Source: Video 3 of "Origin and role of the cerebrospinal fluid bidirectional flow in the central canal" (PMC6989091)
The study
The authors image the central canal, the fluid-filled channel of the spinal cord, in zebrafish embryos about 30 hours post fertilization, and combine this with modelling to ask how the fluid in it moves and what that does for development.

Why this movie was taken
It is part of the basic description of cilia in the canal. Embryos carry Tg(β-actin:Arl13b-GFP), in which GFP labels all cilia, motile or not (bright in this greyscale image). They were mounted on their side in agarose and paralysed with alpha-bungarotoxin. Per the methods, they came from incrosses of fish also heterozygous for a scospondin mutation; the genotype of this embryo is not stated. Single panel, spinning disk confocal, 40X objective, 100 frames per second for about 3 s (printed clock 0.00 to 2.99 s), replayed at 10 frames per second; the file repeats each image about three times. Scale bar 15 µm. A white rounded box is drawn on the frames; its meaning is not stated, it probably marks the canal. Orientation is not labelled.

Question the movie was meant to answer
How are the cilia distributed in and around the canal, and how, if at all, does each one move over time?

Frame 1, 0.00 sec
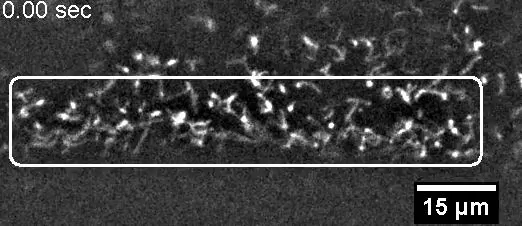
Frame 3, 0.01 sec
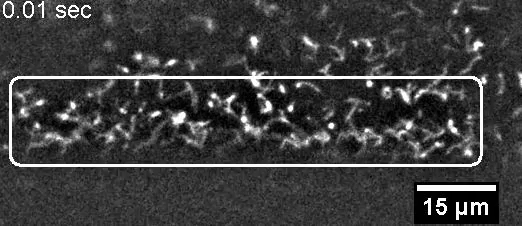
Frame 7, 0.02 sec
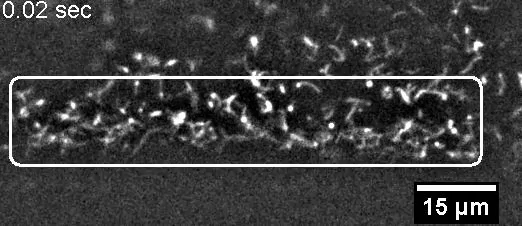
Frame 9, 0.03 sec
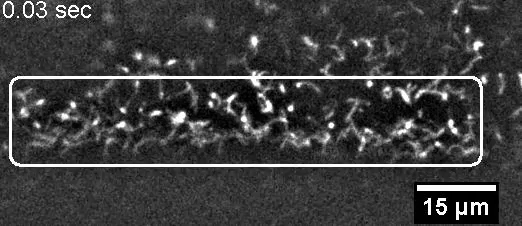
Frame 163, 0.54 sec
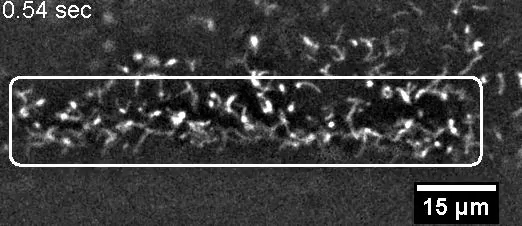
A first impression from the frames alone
Stroke reach swells and shrinks about every 0.35-0.4 s, then stops near 1.2 s, as if neighbouring cilia drift in and out of phase and then settle. Seen: the upper edge of the flickering band is high until about 0.4 s, low near 0.6 s, high near 0.7-0.8 s, low near 0.95 s and high near 1.1-1.2 s. It then stays roughly 1 µm lower, with only a small bump near 2.3 s. The lower edge barely moves, so the band has not simply shifted. The notes recorded the modulation and the drop, but not its near-regular spacing or abrupt end. Known: 10-ms sampling can turn a rate close to 50 or 33 Hz into a slow false envelope, and neighbouring flagella elsewhere can slip in phase and then lock. Inference: two overlapping cilia with slightly different rates may slip and then lock or separate, or one cilium may change amplitude or beat plane. A small change in rate could also end a false envelope, but it explains the lasting drop less well. The spacing also lies roughly within the heart-period range at this age, though the nearby still cilia show no such pulse.

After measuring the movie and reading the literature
One beating cilium's stroke bobs up and down
In one fast-beating cilium of the fish spinal canal, the centre of the stroke bobs up and down by roughly a micrometre about two and a half times a second through a 3-second movie, with no clear change in stroke size; why is not known.

The cause of this motion cannot be settled from the file: there is no depth, heart or fibre record, and the one test for neighbours is inconclusive. What can be described is the motion of one cilium, over about eight slow cycles in one embryo.

The first reader saw the band's upper edge rise and fall every 0.35-0.4 s and then stop near 1.2 s. The rise and fall are real (2.57 Hz, amplitude about 0.5 µm), and so is a lasting drop of 0.5-0.85 µm. The stop is not: a few pixels along, smaller cycles continue to 3 s.

Nor does the reach clearly swell. The beat at an apparent 39-41 Hz has similar size when the cilium is high and low (ratio 0.92, interval 0.80-1.05), whereas a simulated 30% change of reach gave 1.17. Changes up to about 20% remain possible, and the edges of the arc change in opposite senses. At all six beat phases the cilium is 0.6-1.1 µm lower in the slow trough. The stroke is moved or tilted as a whole.

A waveform that is merely sampled slowly could not be in two places at the same beat phase, so aliasing is unlikely, though a five-fold phase lock was just above chance. Static cilia move less than 0.03 px, so focus and stage are excluded.

Neighbours are harder. On recheck, a patch 10 µm or so to the left seemed to follow the slow cycle (0 of 51 shifts, one of eight tests). With surrogates that keep the slow rhythm it did not (p=0.12), and the best of 33 windows does not survive correction. A weak hydrodynamic push is therefore open; locking and settling were not seen. The heart is also open but unlikely: nanometre tissue motion at 2.60 Hz, locking at the 95% surrogate level, p=0.053. Contact with the unlabelled Reissner fibre is untested; at 3 dpf some cilia change orientation with fibre position (PMC10617989).

I favour a slow wandering of posture under a steady beat, at 58%. At 17 other sampled sites the slow motion was usually smaller relative to the beat; one matched it, and there the beat size did change. So no general rule is claimed. The paper already says and shows that some cilia beat irregularly and meander. What is left is a clear single example in which offset and stroke can be separated. Longer films at 500 Hz or more, with the heart and fibre visible, would decide.

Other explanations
1. Interaction with a neighbouring cilium (phase slip or difference-frequency push): about 17%, raised after the recheck. FOR: with a circular-shift null, the patch at x=60-84 followed the slow cycle (mean 0.256, null 95% 0.209, 0 of 51 shifts; 1 of 8 tests). With the stricter phase-randomised null that patch fell to p=0.12; its leading mode (35.6 Hz, 60%) gave PLV 0.36, null 95% 0.42, p=0.18, with unstable phase. The window x=96-120 gave p=0.012 (0.008 in a narrower band), but overlaps the cilium's own base; x=222-246, far away, gave p=0.014. Over 33 windows the best is 0.40 after Bonferroni (0.26 in the narrow band). AGAINST: frequency gaps of about 4 and 7 Hz to the 35.7 and 32.7 Hz neighbours, not 2.6; no lock or settling seen. An injected neighbour at half RMS scored 0.421, so a strong effect would be seen, a weak one not.

2. Contact with unlabelled Reissner fibre, the dim neighbour or the object drifting above: about 10%. The dim neighbour does not track it (0.46, null 95% 0.55). The drifting object's position shows no step at 1.2 s, but the measure is coarse. The fibre and genotype are unknown.

3. Heartbeat: about 9%. FOR: tissue x motion of about 6 nm at 2.60 Hz; PLV 0.76, equal to the null 95%; site coherence p=0.053. AGAINST: other ventral cilia p=0.09, motion about 100 times larger than tissue, irregular intervals. Tissue signal not proven cardiac.

4. Aliasing at 100 fps: about 5%. FOR: five-fold phase lock 0.23, null 95% 0.21. AGAINST: two positions at the same beat phase; 4% explained.

5. Focus or stage shift: about 1%.

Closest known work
Nearest opened: PMC6989091 itself: same tissue, line and age; irregular, unrepeatable beating shown. Left as new: separating slow offset from stroke in one cilium.

PMC10617989 (opened in passages): 3 dpf, 40 Hz; 7/15 dorsal and 4/9 ventral cilia change beating orientation with Reissner fibre position. Same: slow orientation change of motile cilia in this canal. Differs: larval stage, fibre labelled and moving 100-200 nm, frame rate cannot resolve a 40 Hz beat. It makes fibre contact a live rival.

PMC3973360 (opened in passages): Chlamydomonas phase slips with attenuated envelope and higher frequency. Differs: no clear stroke change here.

PMC4915066 (opened in passages): ventricle fluid movement partly heartbeat-dependent at 27-30 hpf; some spinal cilia beat. No heart-locked cilium in passages read.

Abstract openings only: PMC12423655 (flagellar mean shape changes with viscosity while the stroke changes differently), PMC4113993 (hydrodynamic synchronisation).

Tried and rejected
Repeated or spliced frames and stage or focus drift: rejected. Aliasing: unlikely, one marginal sign for it. Stroke-amplitude modulation: 30% excluded by a synthetic control, up to about 20% not. Neighbour phase difference: maximum-level test negative, mean-level shift test positive in 1 of 8, not significant with stricter null and correction; inconclusive. Dim neighbour: no tracking. Heart: borderline, open. Also adverse to calling this site special: by a different centroid measure a patch at x=158 had a higher slow peak ratio (52 against 30 at x=126) and larger slow spread (2.29 against 0.81 px), though x=134 was highest in checks (88) and 36 (122). The census in a check (35 of 90 columns pass) has no false-positive calibration and includes slow drift down to 1 Hz.

